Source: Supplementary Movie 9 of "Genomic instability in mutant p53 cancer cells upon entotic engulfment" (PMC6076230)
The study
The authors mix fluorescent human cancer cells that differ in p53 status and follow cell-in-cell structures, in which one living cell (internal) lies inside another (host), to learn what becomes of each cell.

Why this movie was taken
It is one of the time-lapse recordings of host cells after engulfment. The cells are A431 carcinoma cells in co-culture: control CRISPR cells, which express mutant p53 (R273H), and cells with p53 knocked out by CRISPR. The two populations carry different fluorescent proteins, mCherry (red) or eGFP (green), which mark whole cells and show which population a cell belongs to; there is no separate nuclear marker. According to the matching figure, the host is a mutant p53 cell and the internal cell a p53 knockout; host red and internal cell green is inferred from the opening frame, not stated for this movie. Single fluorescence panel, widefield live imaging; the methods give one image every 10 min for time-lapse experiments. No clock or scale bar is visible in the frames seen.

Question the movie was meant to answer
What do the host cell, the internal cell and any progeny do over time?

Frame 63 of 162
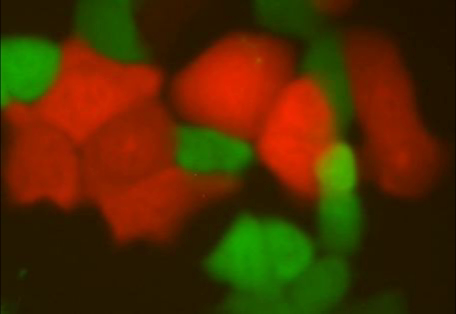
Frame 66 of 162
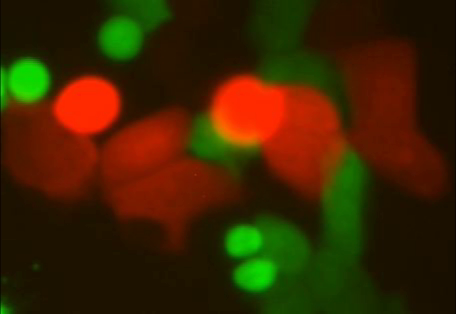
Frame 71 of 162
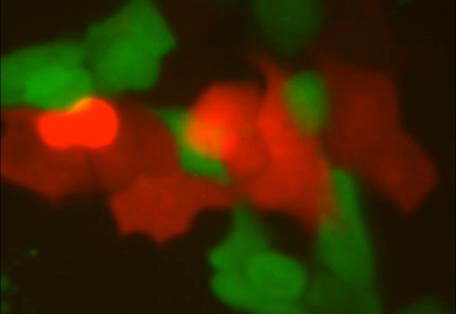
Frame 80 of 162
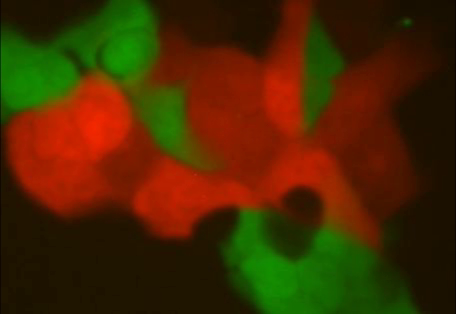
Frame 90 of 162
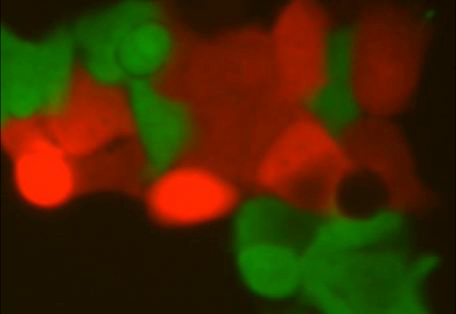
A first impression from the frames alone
The host's mitotic sphere looks about twice the volume of ordinary neighbours, and its progeny spheres return to near-normal size. Seen: by eye on the contact sheets, the host sphere is about 75-80 display pixels across, while most other mutant-p53 spheres are about 60-70. Cubing these rough diameters gives about 1.5-2 times the volume. The two probable progeny spheres at frame 129 are about 65-70. Inference: a doubled cell that splits into three and grows through a normal cycle would give spheres only slightly above normal, as seen. Size would then be label-free support for failed cytokinesis at frames 8-11. Caveats: mCherry saturation, a small bump or overlap on the host sphere's side, and uncertain identity of the upper progeny cell.

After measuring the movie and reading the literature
Host cell is bigger after a failed division
One cancer cell that failed to divide while holding another cell inside it rounded up about one and a half times as large as a typical neighbour at its next division and then split in three, as would be expected of an undivided cell that kept its contents.

The tests that would settle this claim cannot be run: there is no DNA label and the red signal is clipped in every mitotic sphere, so neither doubled DNA nor doubled protein can be measured. Only diameter is available, for one host.

When a cell rounds for mitosis its diameter gives a rough reading of volume. The first reader saw the former host of an engulfed cell round into a large sphere at frames 64-69. The sphere is real and exceeds 10 of 10 other red mitotic cells by circle fit and 9 of 9 by inscribed disc. The fit uses only free edges, avoiding a side bump and an adjoining red cell: 64-67 px against a median of 56.6 px. Volume is about 1.4-1.8 times the median; 'twice' is too much, and the largest neighbour, a poorly isolated cell, comes within 4-26%. The published phase image shows a single ring of matching size, so camera bloom is an unlikely cause.

The host can also be compared with itself. At frame 8 it was round around its cargo. With cargo subtracted, its later sphere is larger at 5 of 5 thresholds, but by anything from 1.23 to 1.95 times. Between the two mitoses it tried to divide around the deformed cargo, relaxed into one cell, released its cargo and spread, then split in three. In Movie 8 a p53-knockout host also rounded larger after a failed division, though brightness changed. Against specificity, a host in Movie 3 that had not failed a division was 1.15-1.4 times its one neighbour.

The claim that progeny return to near-normal size is not established. The upper candidate is normal at frame 128; the lower one widens from 52 to 62.5 px by frame 130, overlapping the host, while lying on bright cells. Lineage was followed by eye through a crowded red sheet.

The best explanation is that the undivided host carried both sets of contents into its next mitosis. The sequence is seen; the doubling is inferred. The source paper already reports failed division, multinucleation and tripolar mitosis, marks several nuclei in this host, and displays the large sphere without measuring it. Failed cytokinesis is known to enlarge cells: tetraploid DLD-1 clones are 1.3-2 times parental volume and an RPE-1 clone 2.4 times. That spread shows why size cannot prove ploidy. What remains new is a rough ratio for one host.

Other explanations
1. Ordinary size variation. For: z 2.2-3.1 with n=1; cell B is within 4-26% by volume; the Movie 3 control is 1.15-1.4x. Against: above 10 of 10 neighbours and above itself at frame 8. About 12%.
2. Host already large or polyploid before frame 8. For: at threshold 130 its cargo-free D is 65.2 px and later growth only 1.23-1.32x. Against: at 150-215 it lies near the neighbours. About 5% as the main cause.
3. Saturation bloom or defocus. For: all spheres clip. Against: ordinary edge slope and a phase ring of the same size. About 2%, though it may add a few px.
4. Overlap with an adjacent red cell. For: bump and contiguous red cell. Against: fits exclude the bump; one ring in phase. About 1%.
5. Fusion with or digestion of the cargo. Against: green cells leave at frames 30-33. Under 1%.

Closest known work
Nearest: PMC6076230 (source, passages opened): same host, failed division, multinucleation, tripolar split; size shown but not measured.
Nearest on size: PMC7877541 (opened at passages): clones made tetraploid by drug-induced cytokinesis failure, volume 1.28-1.98x in DLD-1 and 2.4x in RPE-1; same principle, but G2 cells and no cell-in-cell.
PMC3208627 (opened at passages): p53 status and multipolar mitosis in tetraploids; no size.
PMC10257419 (opened at passages): ploidy alters cell volume.
PMC4891019 (abstract only): asbestos fibres cause cytokinesis regression, multinucleation and multipolar mitosis.
Left as new: only a rough size ratio for one cell-in-cell host. Older entosis-aneuploidy work is recalled from memory; a check did not return it.

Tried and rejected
Integrated mCherry: red clips at 255 and green in clipped pixels is constant at about 41-42. Blob equivalent diameter for the host: inflated by the bump (63-70 px). My first self-comparison of 1.65-1.75x mixed methods; the same-threshold rerun widens it to 1.23-1.95x. Frame 9 self-comparison: cell deformed. Fits for P2 failed and sphere fits enclosed by red cells are biased. Fixed thresholds in Movie 8: brightness changes. Micrometres: not used, since scale bars are inconsistent (50 um in the Fig. 3 legend, 20 um in Supplementary Fig. 2). Sibling fits at frames 19-25 discarded as poor.

